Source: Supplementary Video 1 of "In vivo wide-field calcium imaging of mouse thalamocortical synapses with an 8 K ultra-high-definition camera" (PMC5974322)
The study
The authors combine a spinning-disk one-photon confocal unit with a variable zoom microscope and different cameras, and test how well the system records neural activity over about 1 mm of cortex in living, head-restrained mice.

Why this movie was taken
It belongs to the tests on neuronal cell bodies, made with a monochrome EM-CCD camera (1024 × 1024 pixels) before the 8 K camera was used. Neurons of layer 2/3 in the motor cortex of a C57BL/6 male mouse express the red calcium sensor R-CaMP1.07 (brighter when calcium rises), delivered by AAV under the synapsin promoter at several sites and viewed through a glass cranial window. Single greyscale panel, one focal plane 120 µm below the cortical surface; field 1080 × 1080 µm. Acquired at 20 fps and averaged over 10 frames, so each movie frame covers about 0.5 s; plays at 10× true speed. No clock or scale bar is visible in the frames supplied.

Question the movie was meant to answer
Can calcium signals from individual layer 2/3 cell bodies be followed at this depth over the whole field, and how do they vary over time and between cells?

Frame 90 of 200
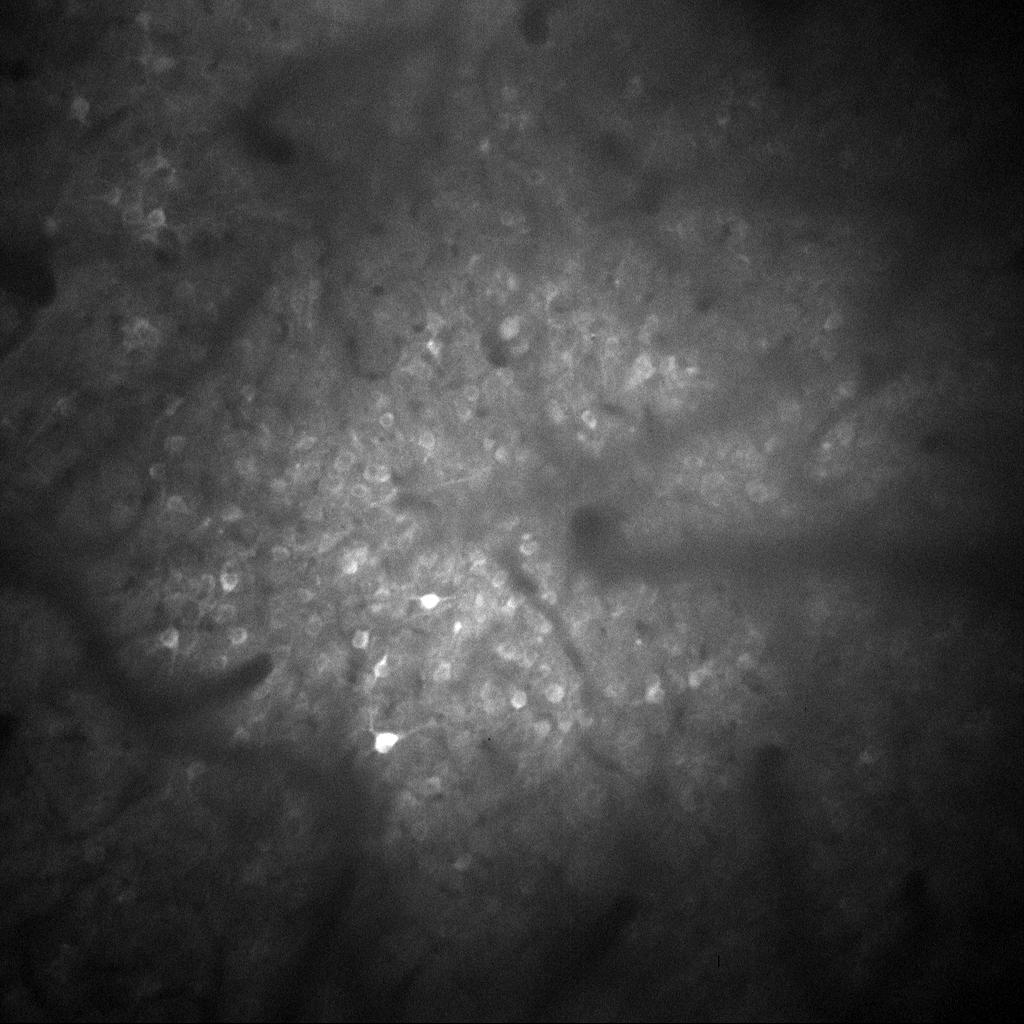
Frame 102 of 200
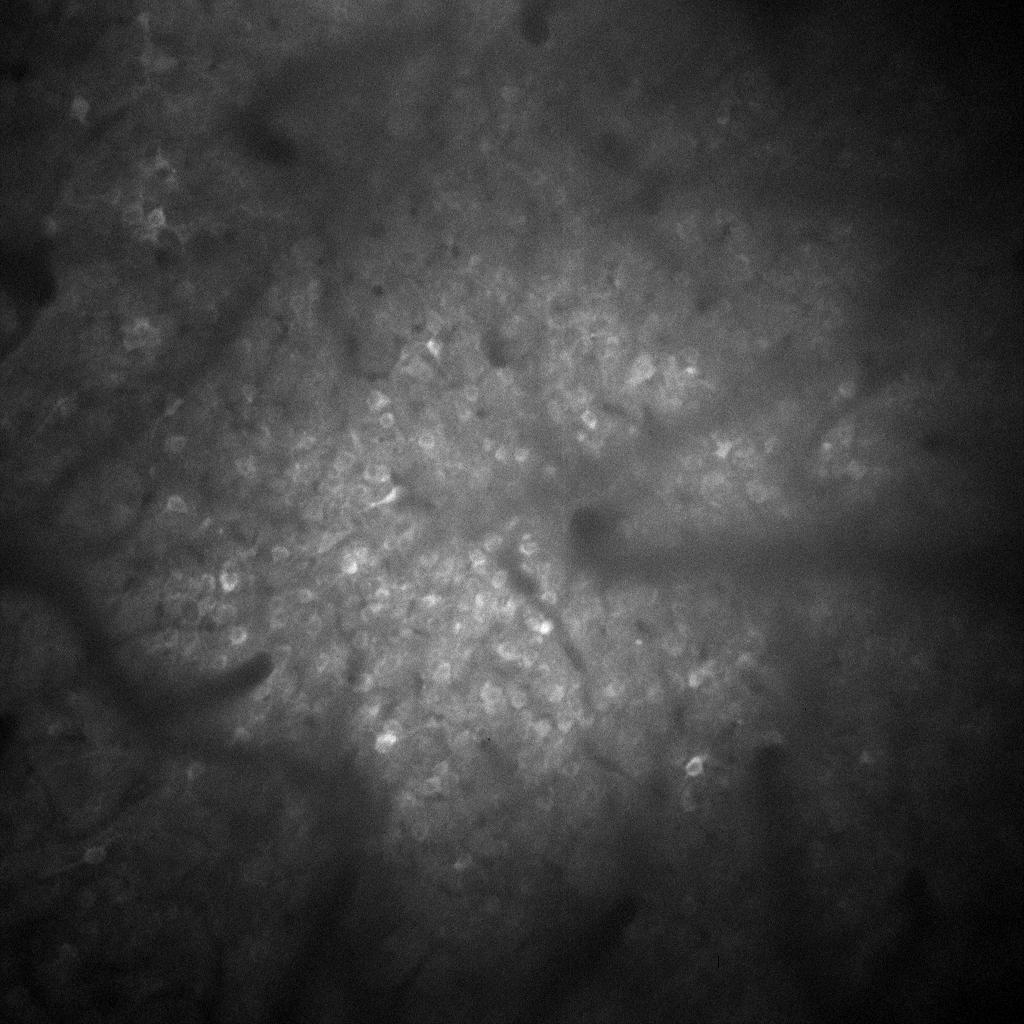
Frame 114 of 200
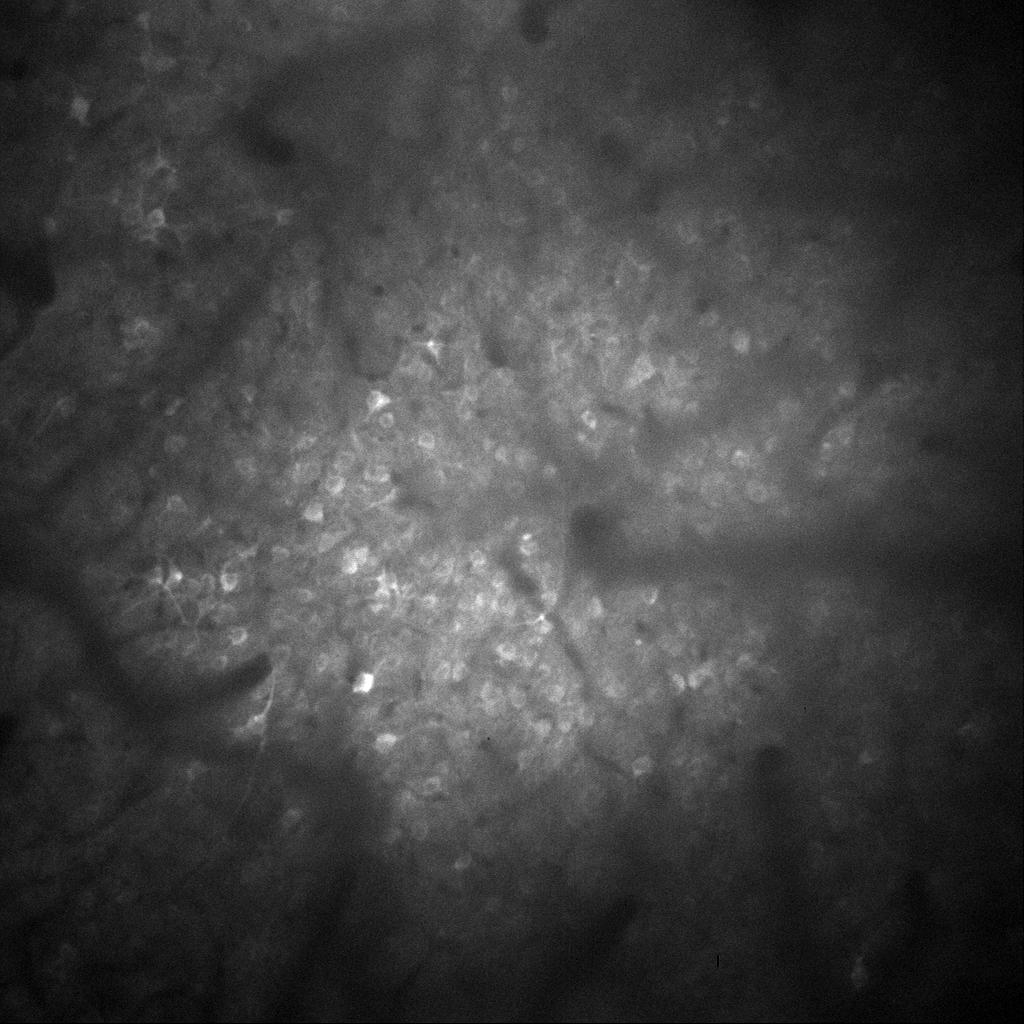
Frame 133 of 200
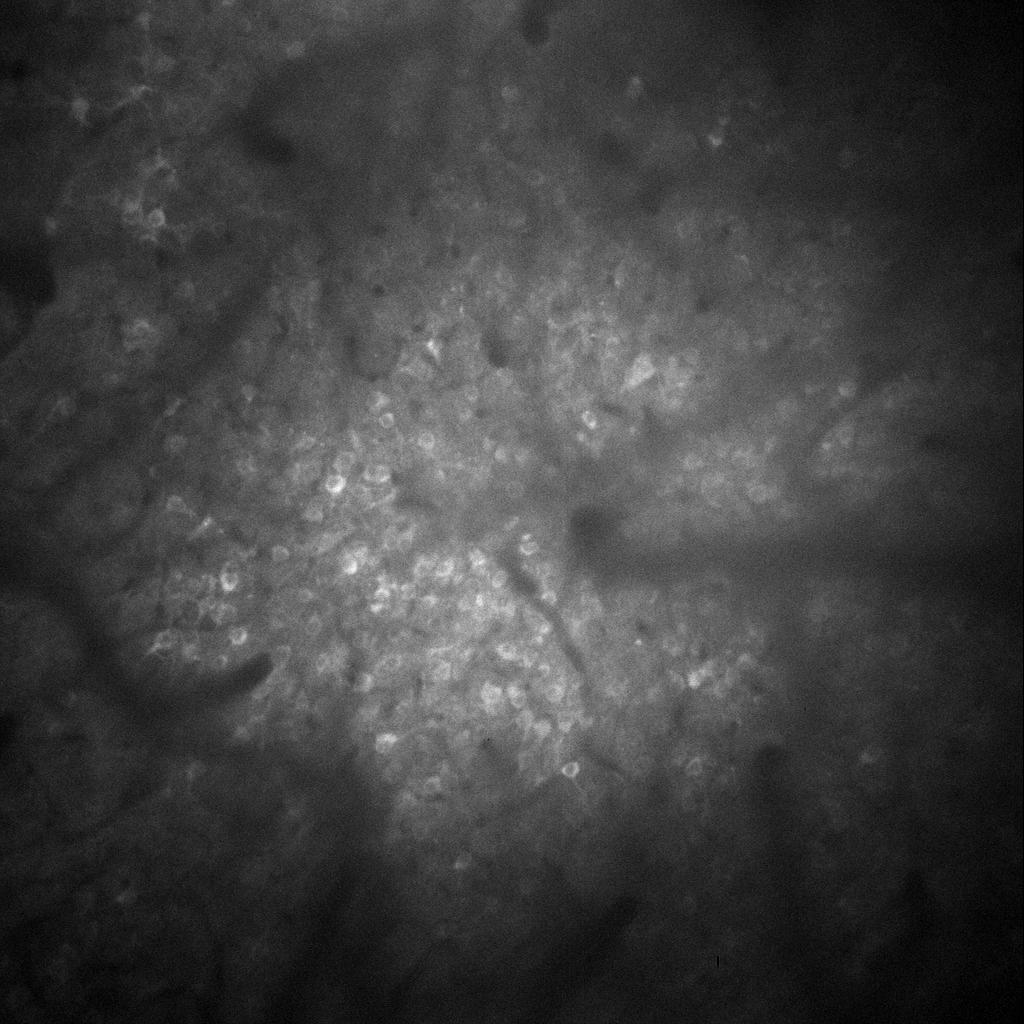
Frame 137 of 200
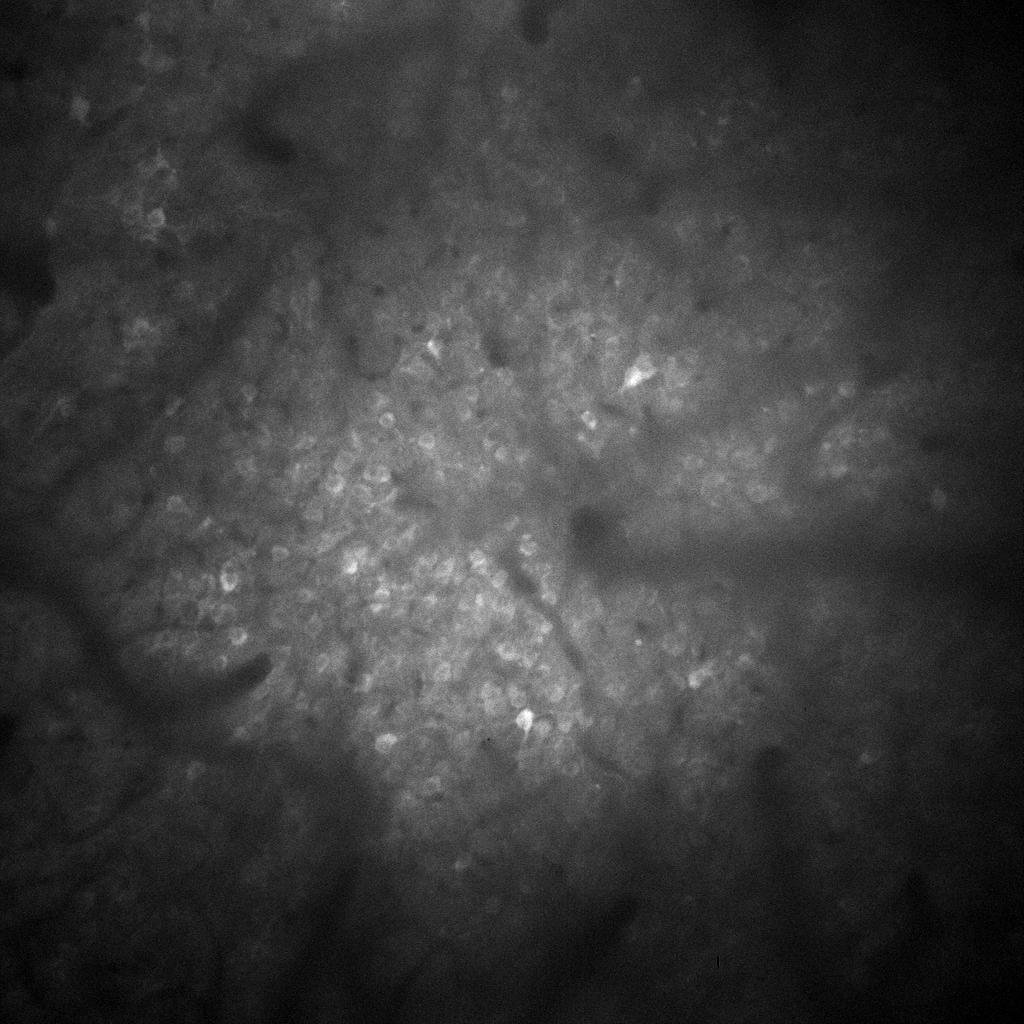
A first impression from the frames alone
A compact local hot spot: branched processes light first, then a tight clump of touching somata loads at the same site. Seen: at frame 114 fine branched processes light at one site in the central cluster. At frame 120 a clump of adjoining somata at the same place is among the brightest objects of the movie, and by 126-133 it resolves into separate ring-shaped cells that fade. Short bright processes also show near this site at frame 52. Most other recruitment is scattered over hundreds of micrometres, so this local co-activation stands out. Inference: it could be a strongly interconnected or clonally related local group, shared input onto a micro-domain, or one large neuron whose proximal dendrites overlie its neighbours. The processes leading the clump by a few seconds raises the guess that dendritic or presynaptic activity primes the group. Chance overlap and out-of-focus blur remain possible.

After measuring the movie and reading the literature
Touching neurons flash together once, compatible with chance
In one event of a mouse motor cortex movie, two or perhaps three touching neurons brighten within the same half second; the 'branches' seen first belong to one of those same neurons, and a single shared event cannot be told apart from chance.

What cannot be settled comes first: whether these neurons are coupled needs repeated joint events, and this 100 s movie has one. The movie is also clipped and averaged to half-second frames, so order within a frame is lost.

The flash is real. The field does not move, and the site goes from 4 to 204 saturated pixels in one frame, frame 118. Its footprint is the largest of 350 onsets measured, about three times the median, so the first reader was right that it stands out.

The 'branches first' part has a plain reading. The small onsets at frames 52, 114 and 117 show the corners, stem dendrites and faint outline of one neuron, A, the upper member of the clump. The leading processes are one participant's own smaller calcium events. They do not reveal an outside input, although unseen axons are untested.

The lower part, B, has one large onset, at 118, together with A. It is probably one ring-shaped neuron about 20 px across, but two cells remain possible. The clear ring at frame 126 is another neuron with its own onset, not the clump resolving. Saturation makes the cells look fused at 118-122.

Some measurements go against a purely accidental meeting. B may rise weakly with A at frames 114 and 117, above the regional change, although it stays flat during A's event at 52. A bright neuron about 60 px away peaks at 118-119.

Is the coincidence surprising? Raw peak counting suggested a huge local excess, but nearly all those groups are single neurons detected twice or more. With 358 merged events, shuffled times predict 2.2 same-frame pairs at 12-25 px, range 0-6. Between 22 and 32 px I count 5 against 2.5 expected, inside the range, and no distance out to 900 px shows an excess. Touching pairs closer than 22 px could only be counted by eye: about 4-6, including a similar pair at frame 97. A trio would be rarer than a pair.

Fig 2 of the source paper shows touching footprints and shared peaks, without a co-activity analysis in the passages read. Correlated neighbouring motor cortex neurons are already reported in marmoset (PMC5951821), and contamination by neighbours and dendrites is a recognised trap (PMC8815790). The other movie shows axons.

Conclusion: one joint event of two, perhaps three, touching neurons, compatible with chance. Priming of the group by leading branches is not supported; coupling is untested.

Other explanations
1. One large neuron plus blur (about 10%): for, contiguous footprints and similar decays, axial blur of 8.5-11 µm at centre (Fig 1); against, A is active with B flat at 52, separate outlines at 118. 2. Coupled, clonal or shared-input group (about 20%): for, same onset frame, largest footprint, possible weak co-rises of B at 114 and 117, a third neuron about 60 px away peaking at 118-119; against, B flat at 52, one large joint event, and no excess of close coincidences beyond the permutation range. 3. Dendritic or presynaptic priming of the group (about 3%): against, the leading branches are A's own and 1 of A's 2 separate earlier episodes (52; 114-117) was followed by no clump; axons are not visible, so an unseen input is untested. 4. Movement, focus or splice (<1%): shifts at most 0.15 px. 5. Display saturation: real; it fuses the cells at 118-122 but does not create the event.

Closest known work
Nearest opened: PMC5951821 (the one passage matching my search words): marmoset motor cortex L2/3, CNMF, pairwise correlation falls with distance and neighbouring neurons are correlated. Differs in species, task, two-photon optics and in using many pairs. PMC8815790 (passages): false transients from a neighbouring soma or dendrite, with more overlap in one-photon movies; same confound. PMC5823956 (passages): overlapping somata and neurites separated by NMF. PMC3575568 (search opening only): connected local clusters, theory for rival 2. What is left as new: nothing beyond one unrepeated instance. Searches found no branch-first clump paper, but they cover only open titles and abstracts.

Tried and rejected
Five-component NMF merged A and B, because the joint event dominates; replaced by onset images and a template fit whose B mask was hand-drawn. A first coincidence test gave a large local excess (209 against 15 at 10-16 px) and an excess out to 250-400 px, but it included edge-line artefacts and split neurons. After registration and edge removal, 57 groups against 3.5 expected remained; the gallery shows nearly all are single neurons with bright dendritic corners. After merging, neither the close excess nor the wider one remains, so my earlier suggestion of general shared drive is withdrawn. Limit: merging peaks under 22 px also hides true touching pairs, so those rest on an unblinded eye count of 4-6.

